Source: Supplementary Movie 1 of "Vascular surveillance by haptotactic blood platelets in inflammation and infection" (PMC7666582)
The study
The authors image single blood platelets in living mice and in vitro, and ask how they behave in inflamed vessels compared with clots, and what role the actin cytoskeleton plays.

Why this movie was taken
It belongs to the basic description of platelets and their surroundings in vivo. It is a compilation opening with a title card. Parts listed: (1) spinning-disc intravital microscopy of cremaster muscle vessels after LPS (imaging from about 4 h; 17-23 s per frame; z-steps 2.5 µm), with antibody-labelled platelets and CD45-labelled leukocytes; (2) confocal intravital microscopy of mesenteric vessels injured with ferric chloride, with labelled platelets and fibrinogen (methods: 990 ms per frame); (3) 3D reconstructions of confocal slices of inflamed cremaster vessels, including fibrinogen. Mice are presumably wild type. The last frame is a rendered reconstruction in magenta, blue and green, scale bar apparently 5 µm; which colour marks what is not stated in the available text. Playback speed is unknown.

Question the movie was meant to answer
How do individual platelets behave in inflamed vessels and in clots, and how is fibrinogen arranged around them?

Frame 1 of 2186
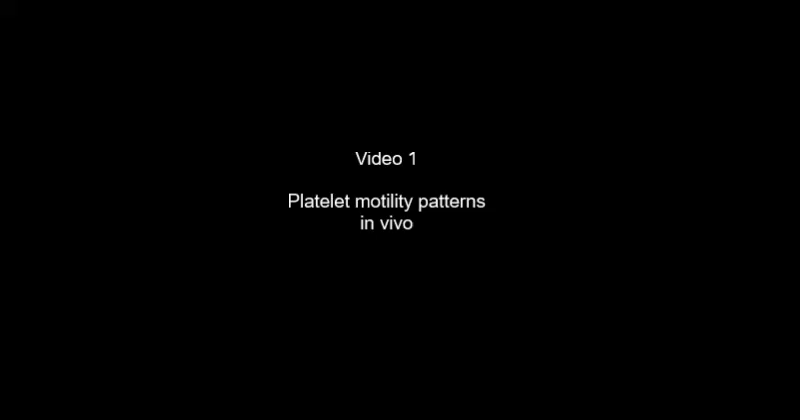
Platelets are small, anucleate fragments of megakaryocytes that circulate as discs and survey the vessel wall. From other work, they are caught at damaged or inflamed endothelium through GPIb binding to von Willebrand factor, and activation then switches the integrin αIIbβ3 into a state that grips fibrinogen. Inside the platelet, Arp2/3-driven actin branching pushes out lamellipodia while myosin pulls on the adhesions, so a bound platelet can spread, contract or, if its substrate yields, possibly move.

The movie will set two situations side by side. In cremaster vessels after LPS, cytokine-activated endothelium recruits leukocytes, and platelets probably adhere singly among them, perhaps helping to keep the wall sealed where leukocytes cross. In mesenteric vessels, ferric chloride injures the wall and drives platelets to aggregate into a thrombus, where fibrinogen bridges neighbouring cells and thrombin can convert it to fibrin. The comparison asks whether a lone platelet on the wall can migrate in a way that one locked into a clot cannot, and how fibrinogen is laid out around each.

No biological state can be read yet: this frame is a title card announcing "Platelet motility patterns in vivo", with no vessel or cell in view, so motility is still a claim to be tested.

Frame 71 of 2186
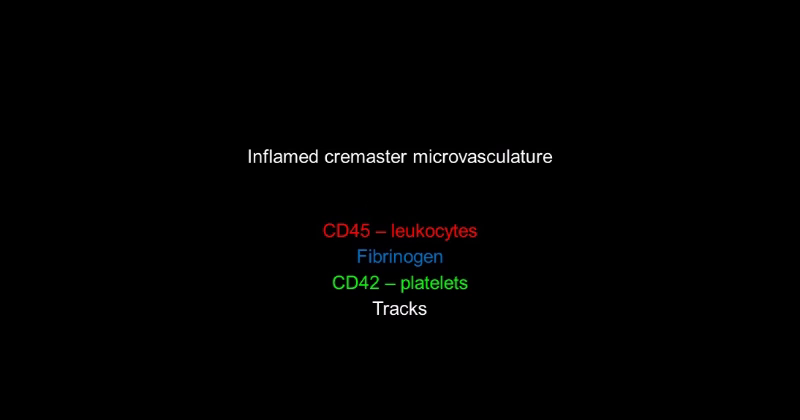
No cell is in view yet; the movie has moved to its first setting, the inflamed cremaster microvasculature, and this card names what will report on it. Platelets will be marked by CD42, which belongs to the GPIb-IX-V complex, the same receptor family that catches von Willebrand factor. It sits on resting and activated platelets alike, so the label will show where platelets are but not whether they are activated. CD45, a phosphatase on the surface of nearly all leukocytes, will show recruited white cells without separating neutrophils from monocytes.

Fibrinogen is listed here too, so any deposit on the inflamed wall could be compared with platelet position; the label alone probably cannot distinguish adsorbed fibrinogen from fibrin. Tracks will follow cells over time. A platelet crawling by its own actin should take a path that flow, vessel movement or a ride on a leukocyte cannot explain.

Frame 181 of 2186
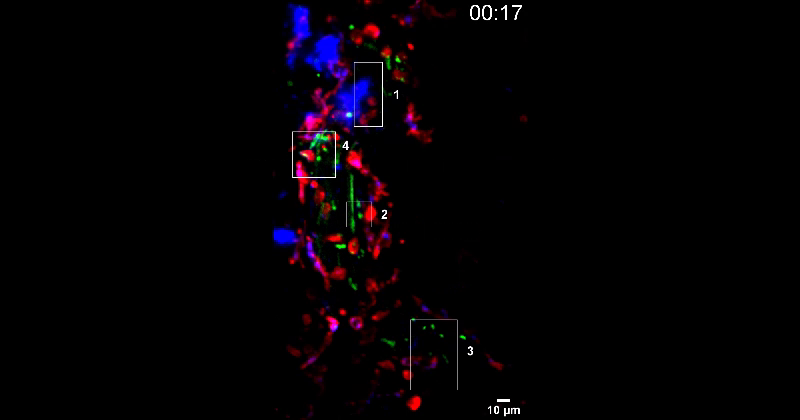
The inflamed vessel has recruited many leukocytes, while most of its platelets lie singly or in small groups rather than packed into a thrombus. CD45-positive cells crowd the venule-like segment. Rounded ones are probably adherent or crossing, and branched ones along its edges may be perivascular macrophages, some perhaps carrying fibrinogen label. CD42 marks small platelets scattered among them; in region 4 they cluster more densely, and one signal overlaps a leukocyte, so a platelet there may be bound to it.

The straight CD42 streak running into region 2 is roughly 40 µm long, far longer than a platelet. It is probably a platelet carried by flow and smeared during exposure, so blood still seems to be moving past the adherent ones.

Fibrinogen forms coarse patches, mostly without platelets, though one platelet sits on the patch by region 1. Deposition therefore need not coincide with aggregation. At 17 s, with a single view, crawling cannot yet be judged.

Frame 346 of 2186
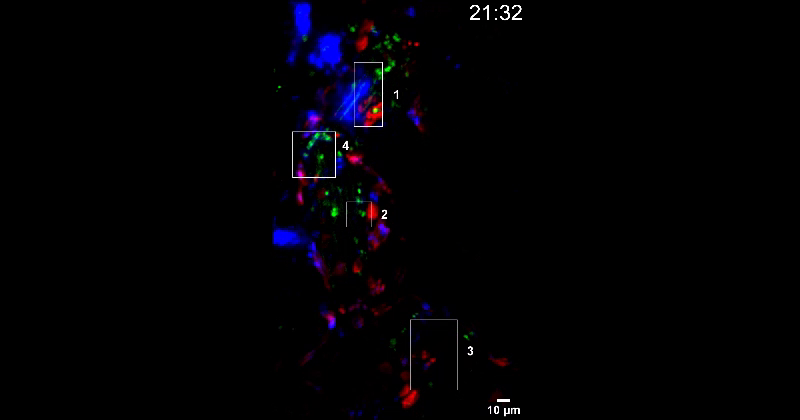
Over 21 minutes the inflamed vessel keeps platelets attached without building a thrombus. CD42-positive platelets still lie singly or in loose groups: they persist in region 4 and collect beside region 1. In region 3 a small group gathers next to a leukocyte between about 5 and 14 min, then disperses, so even a cluster on the wall does not go on to grow. This fits adhesion and release in balance, although focus drift could also remove cells.

Leukocytes differ in behaviour. A rounded one in region 4 moves roughly 8-9 µm along the wall by 11 min, close to 1 µm/min, probably crawling; it then hardly moves further, dims from about 12 min and is lost by 15-16 min. It may be crossing the wall out of the imaged depth, but CD45 falls by about half over the whole vessel while platelet and fibrinogen labels hold steady, so bleaching could hide it too. The leukocyte beside region 2 stays put, as do the branched edge cells, supporting resident macrophages.

The large fibrinogen patches barely change and recruit no lasting platelet cluster. The platelet signal I placed on the patch by region 1 becomes elongated, then disappears; parallel streaks there later may be flowing platelets or fibres.

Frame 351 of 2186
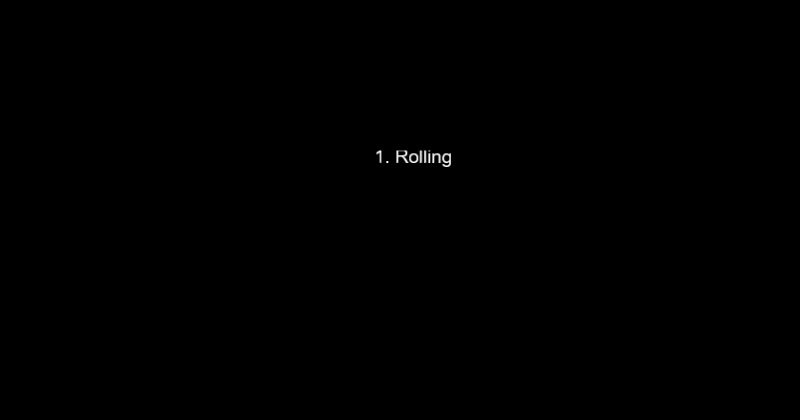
Platelets exchange on the inflamed wall within half a minute, while the leukocytes beside them stay put. By 22:06, CD42-positive platelets have regrouped near region 2, more have appeared in region 3, and the bright platelet signal over the CD45-positive cell in region 1 has nearly gone. Leukocytes and fibrinogen patches hold position, so vessel drift cannot explain this. Region 4 keeps its cluster. The parallel streaks over the fibrinogen patch have mostly faded, which favours flowing platelets over fibres.

The card now names rolling, probably the behaviour in region 1, but shows no cells. Rolling is driven by flow: from other work, GPIb–von Willebrand factor or P-selectin–PSGL-1 bonds form at a platelet's front and break at its rear, without needing actin-driven crawling. It should therefore run downstream, often in stops and starts. At about 17 s per view, fast rollers would leave between views, so only slow or pausing ones can be followed.

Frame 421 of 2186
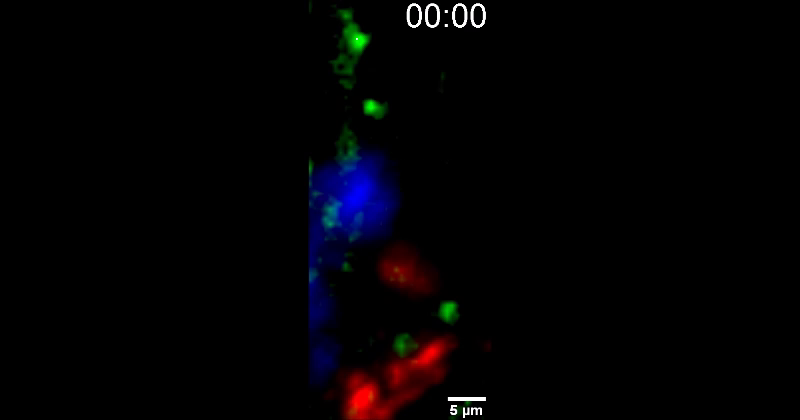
Individual platelets sit on the inflamed wall without aggregating, but this is the first view (00:00) of the rolling sequence, so no platelet has yet been shown to roll. Four compact CD42-positive bodies, each about 2-3 µm across, match single platelets. They look sharp, so they are probably bound or slow, because free-flowing cells would smear during exposure.

One platelet borders an irregular, elongated cell that is probably a CD45-positive leukocyte, and another lies a few micrometres away. A rounder cell nearby, about 7 µm wide, also fits a leukocyte, with only faint platelet-marker specks over it. Contact would allow P-selectin-PSGL-1 binding, but overlap in depth could look the same.

The broad, diffuse patch is probably fibrinogen, crossed by a broken line of weak CD42 signal that may be moving or out-of-focus platelets. Rolling would show as stepwise downstream displacement of one platelet while the leukocytes and patch stay still.

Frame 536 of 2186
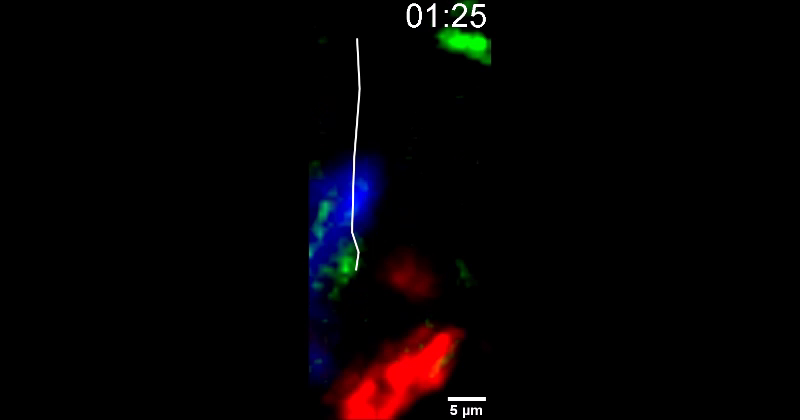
One CD42-positive platelet travels about 31 µm along the wall in 85 s, best explained by rolling under flow. Its path is nearly straight, with steps of about 7-10 µm per view to 00:51, then only 2-3 µm, so it slows from roughly 0.5 to 0.15 µm/s after passing the probable fibrinogen patch. That average, about 20 µm/min, is far faster than actin-driven crawling on fibrinogen in vitro, where platelets cover at most about 80 µm in two hours (PMC8616354), yet far slower than blood. Transient bonds, probably GPIb-von Willebrand factor or P-selectin-PSGL-1, would hold it back, and new bonds may explain the slowing.

The CD45-positive cells and the patch stay largely in place, so neither vessel drift nor a ride on these leukocytes accounts for the path. Neighbouring platelets change at every view; at 00:17 a long platelet signal, either an aggregate or several passing cells, lies beside the path and has left by 00:34. Matching one cell across 17-s gaps therefore carries some risk. The platelet at the track's end is compact at 00:51 but dim and diffuse at 01:08 and 01:25, so the slow phase is the least certain part. The sequence then replays; the second passage is not another platelet.

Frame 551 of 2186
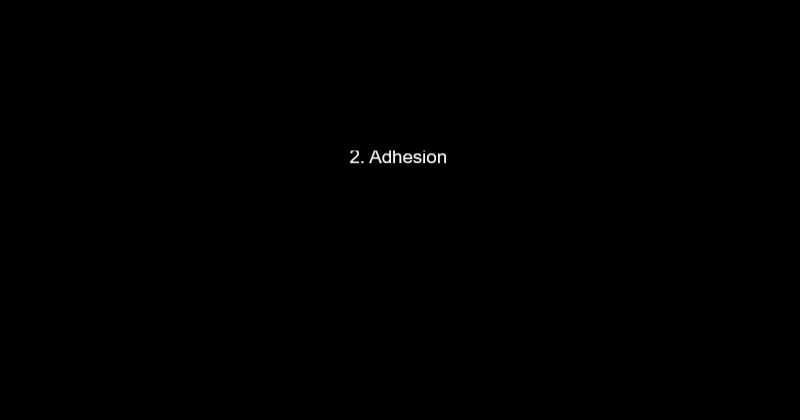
No cell is in view, so the rolling platelet's fate stays open: its slowing to about 0.15 µm/s was never followed to a full stop. The card names adhesion, the second behaviour set apart on the inflamed wall, probably taken from the numbered region 2.

From other work, firm arrest follows when signals from GPIb or from agonists reach talin and kindlin, which switch αIIbβ3 to its high-affinity state. The integrin then holds fibrinogen or von Willebrand factor long enough to resist flow, where GPIb bonds alone break within seconds.

An adherent platelet should keep its place relative to stationary leukocytes over many 17-s views, perhaps spreading or wobbling with flow. Arrest on a leukocyte would look similar unless that leukocyte moved. CD42 cannot report integrin activation, so only staying put can be tested, and it would give the baseline against which crawling must be judged.

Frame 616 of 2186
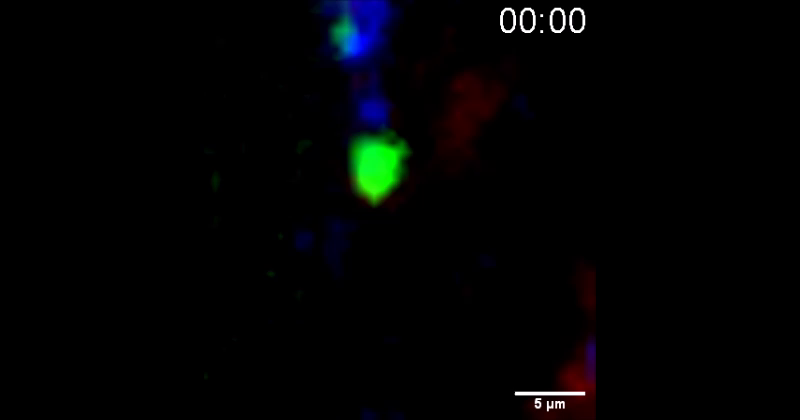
One platelet, probably already attached to the inflamed wall, opens the adhesion sequence, but at 00:00 arrest has not been shown. The bright CD42-positive body measures about 4 by 5 µm, larger than the 2-3 µm platelets in the rolling sequence. It may have begun to spread, or it may be two touching platelets or one enlarged by blur and saturation.

It narrows to a point at one end and carries a small projection on the opposite shoulder. The point could be an adhesion site or membrane tether pulled out by flow, and the projection an actin-filled protrusion, but a single view cannot distinguish these from a loosely attached neighbour.

A broken line of another marker almost reaches its blunt side and leads to a second, weaker platelet signal about 9 µm away. Whether that line is fibrinogen or leukocyte is unclear, so αIIbβ3 gripping fibrinogen here is only a possibility. Later views must show the platelet holding place relative to these neighbours.

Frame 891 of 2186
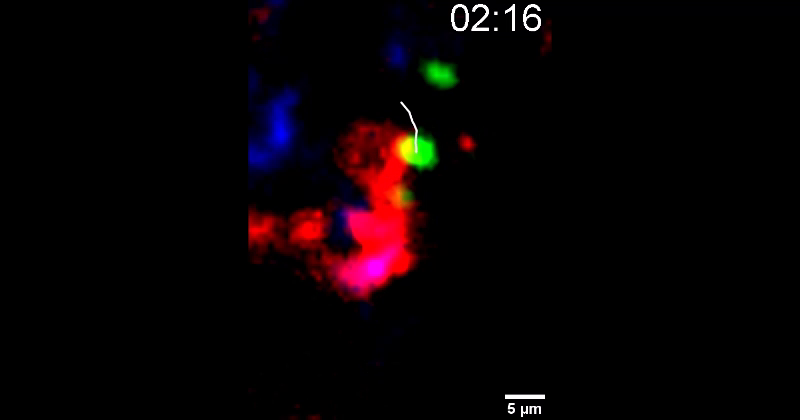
The adhesion sequence shows firm arrest under flow: the CD42-positive platelet stays within about 1 µm of its starting place from 00:00 to 05:06, and its pointed end soon rounds off, so the point was transient. Streaks of flowing platelets pass a few micrometres away, and a second platelet-sized body appears at 01:08 and is gone by 01:42, so blood keeps testing the bond. One dip in its signal at 03:07 is brief and probably a focus change. The other marker, lining the arrested platelet, differs from the CD45-marked leukocytes and is likely fibrinogen, a probable αIIbβ3 ligand.

In the next sequence a platelet travels with a leukocyte but not as fixed cargo. At 00:00 it sits on the trailing pole of a round leukocyte. By 02:16 it has moved about 6 µm and lies on the flank, while the leukocyte now touches its neighbour. By 04:15 it has gone about 10 µm, whereas the leukocyte's trailing edge has advanced only about 5 µm. Thus the platelet slides or crawls forward over its carrier at 2-3 µm/min, far slower than the roller; the largely steady lower leukocyte argues against drift.

Elsewhere, PSGL-1, the ligand for platelet P-selectin, gathers in the rear uropod of polarised neutrophils (PMC2671458); the starting pole fits this. Its later place on the flank means that such binding, if present, must let go or slide.

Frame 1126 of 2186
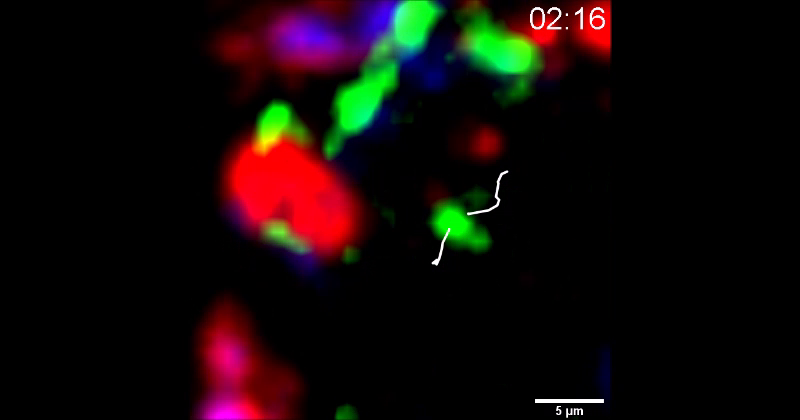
One platelet finishes its passage on a leukocyte, and the next region gives the first good candidate for platelets moving on their own.

The CD42-positive platelet advances about 4 µm from 02:16 to 04:15, then slows and turns sideways. Meanwhile its CD45-positive leukocyte, pressing past the lower one, catches up: by 07:22 its trailing edge has moved about 9 µm in all, close to the platelet's own total. This shared course supports transport overall, with the platelet shifting over its carrier on the way. By 07:39 the platelet signal curves around the leukocyte's edge, and by 09:04, when that leukocyte's CD45 has shrunk to a faint rim, an elongated platelet signal remains beside it. It has probably spread, although a second platelet could lengthen the signal.

In the migration example, two platelets well clear of the large leukocyte approach each other from 00:00. The upper one covers about 5.5 µm by 02:16, just over 2 µm/min; the lower first slips about 1 µm away, then advances some 3 µm to meet it. Steady flow or tissue drift could not push neighbours in opposite directions, so actin-driven crawling pulling on integrin bonds is plausible. The upper signal dims before they meet, and the joined, two-lobed signal is no larger than the lower platelet alone, so they overlap or one is partly out of view. Carried and crawling platelets share this speed, so path is the better test. Little fibrinogen is detectable beneath them.

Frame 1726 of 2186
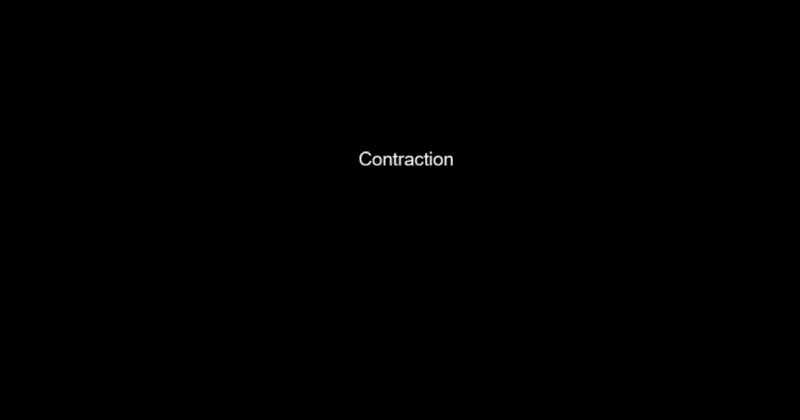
Platelets on the inflamed wall keep moving without a leukocyte, one pair reversing and another platelet travelling steadily. In the first example the joined track turns back: it is about 2 µm back by 04:49 and 3-4 µm by 09:55, then lingers there to 12:28. Reversal argues against rolling and fits crawling, although the joined signal stays the size of one platelet, so one partner may have left or exchanged identity. A CD45-positive leukocyte retreats about 10 µm over 12 min, yet the platelet at its edge stays put beside weak fibrinogen. That platelet is probably anchored to the wall, so overlap with a leukocyte need not mean transport.

The second example is clearer. A single small platelet, often elongated along its path, advances about 13 µm in 10:29, almost straight, and reaches a stationary group of platelets. It averages 1.3 µm/min, with about 4 µm in the first 100 s, a slow phase, then a final burst near 4 µm/min. The neighbouring platelets stay in place and no leukocyte accompanies it, so drift and carriage are unlikely; actin-driven crawling is the best reading. Flow direction is not given here, so I cannot say whether it went upstream, and its signal fades in some views.

Cards then introduce mesenteric thrombus, labelled only for CD42, and contraction; no cells show. Myosin IIa pulling through αIIbβ3 on fibrin(ogen) should draw bound platelets together, but fibrinogen itself will not be visible.

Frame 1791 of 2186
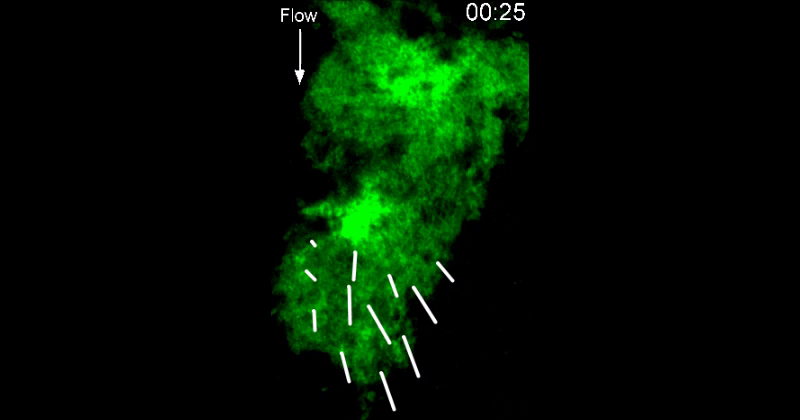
The downstream tail of a thrombus is being pulled back upstream, against the drag of blood, as its bound platelets shorten the mass together. At 00:00 the CD42-positive platelets form a continuous mass in the mesenteric vessel, unlike the scattered platelets on the inflamed wall, and its tail stretches downstream of a small dense region. By 00:25 the tracked points in the tail have moved about 7-10 µm upstream, roughly 0.3-0.4 µm/s, leaving empty lumen behind the tip.

The tracks run side by side without crossing, so neighbours keep their order at first. They are long in the tail and only about 1.5-5 µm on one flank, where they point outward as well as upstream and the edge bulges by about 7 µm. The projected area hardly changes, so over these first 25 s platelets are redistributed more than packed. Uniform tissue drift would not give such a pattern; shortening toward an anchored or stiffer zone would. From other work, myosin IIa pulls on actin coupled through αIIbβ3 to fibrin(ogen), adding many small forces.

Elastic recoil after a drop in flow could look similar, and no marker here reports force.

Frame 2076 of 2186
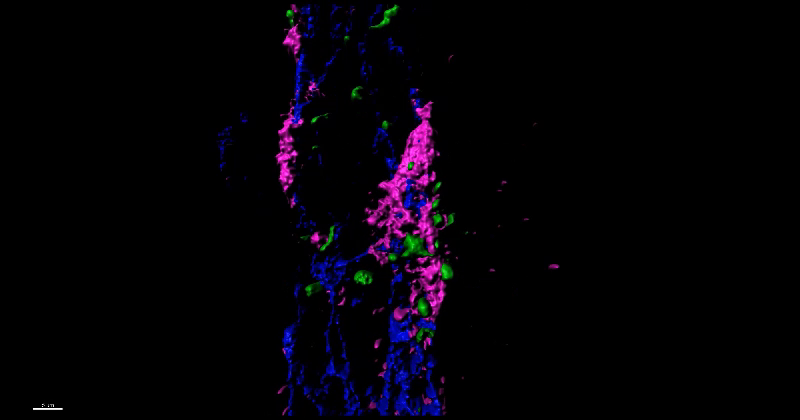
The thrombus contracts quickly into a narrower, denser mass. The longest tracked path covers about 46 µm by 01:15 and only some 6 µm more by 04:10, ending with tracks from across the tail converging on one small zone at the retracted edge. The projected area falls from about 2700 to 1100 µm² by 03:45, and the platelet signal within it becomes brighter. Some flank platelets first shift outward, then reverse inward, which uniform drift cannot produce. Myosin IIa pulling through αIIbβ3 on fibrin(ogen) is the likely motor, but a fast start that levels off could also be recoil. Lost material adds to the shrinkage: a lobe beside the tail at 01:15 dwindles and is gone by about 02:05, leaving only a small separate fragment.

In the reconstructed inflamed venule, platelets lie mostly singly, about 3 µm across if the bar is 5 µm. Fibrin(ogen) forms patches along the VE-cadherin-marked wall. Several platelets sit in or beside the largest patch, more association than I saw earlier, while others contact little fibrin(ogen). VE-cadherin looks interrupted beneath the patches, possibly leaky junctions, though thresholding or masking could cause this. Such separated platelets have few neighbours to pull against, which probably leaves them free to crawl.

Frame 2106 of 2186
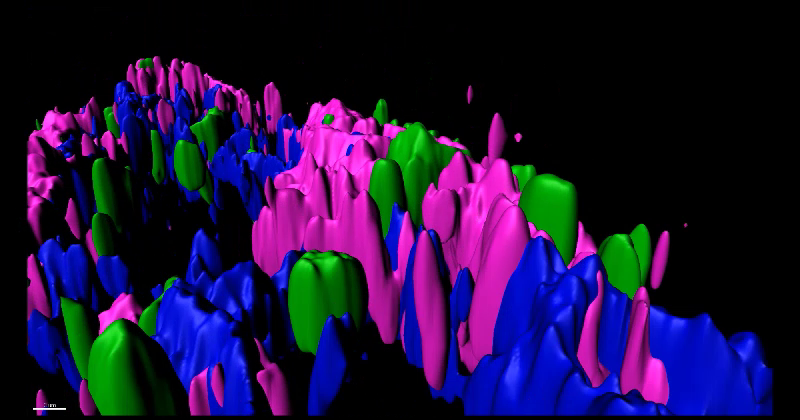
The reconstruction holds one moment of the inflamed venule, so no platelet moves here; only the viewpoint changes, closing in and then tilting. The oblique view supports real association between some platelets and fibrin(ogen), because several stay nested in or against the largest patch when seen from the side. One, about 4 µm across, has an angular outline with pointed corners reaching the rim of a gap in the meshwork. It has probably spread and gripped fibrin(ogen) through αIIbβ3, although two merged platelets could look similar. Others remain rounded and separate.

VE-cadherin also appears within the patch, so the junctional interruption I described is partial at most, and a leak there remains a guess. The patch, a porous sheet along the wall with platelets dispersed through it, does not resemble a packed thrombus. Its height cannot be read: every label is drawn into columns by poor depth resolution, which also hides whether platelets lie on its luminal face or within the wall.

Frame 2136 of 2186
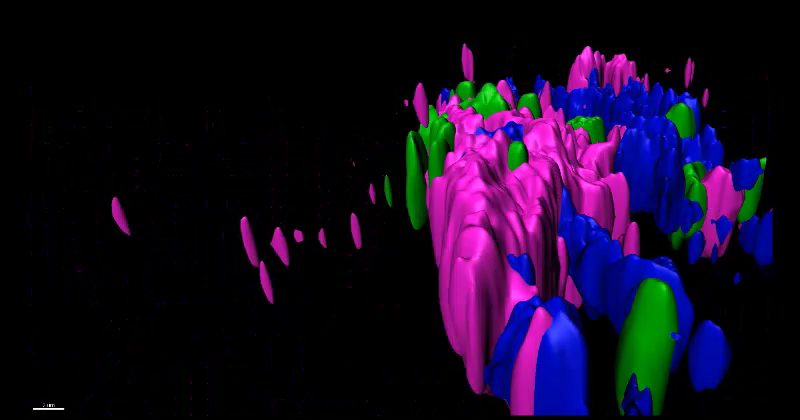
Nothing in the venule moves: this is still one fixed moment, and the orbiting viewpoint only shows how its parts are arranged. The fibrin(ogen) sheet runs along one border of the VE-cadherin-marked wall. Platelets stand along both of its flanks and between its folds, so contact is not an artefact of one viewing angle. Across the gap, a curved platelet signal arches around a smaller fibrin(ogen) deposit, with VE-cadherin alongside. That platelet may have spread around the deposit, using αIIbβ3 to grip it, though several touching platelets would look alike.

Beyond the sheet's outer flank, VE-cadherin stops and only small, separate fibrin(ogen) specks and a tiny platelet-marker signal remain. Plasma fibrinogen may have leaked into tissue there, but background signal passing the threshold is equally possible. Platelets near a leaky border could help seal it, which a static view cannot test.

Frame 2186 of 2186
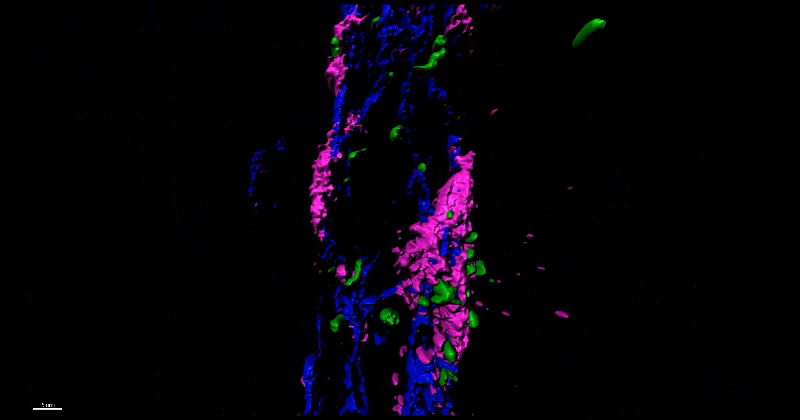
Platelets in this inflamed venule remain dispersed along a wall that is only locally coated with fibrin(ogen). The sample is one fixed instant, so the return to an overview adds arrangement, not behaviour. If the bar is 5 µm, the main deposit runs about 35 µm along one side of a roughly 28 µm wide vessel, with a thinner strip opposite. Platelets gather around the main deposit but also lie singly elsewhere, so fibrin(ogen) probably favours their retention without being the only thing that holds them.

Several platelets line the deposit's outer, tissue-facing flank, beyond much of the VE-cadherin signal. Fibrin(ogen) specks scatter into the tissue mainly on that same side, which strengthens my guess of a local leak, though masking and poor depth resolution remain concerns. One curved platelet-marker signal, about 6 µm long, lies some 20 µm outside the wall; it may be an escaped platelet, one in an unlabelled capillary, or nonspecific label. Whether such platelets migrated there or plug leaks cannot be read here.

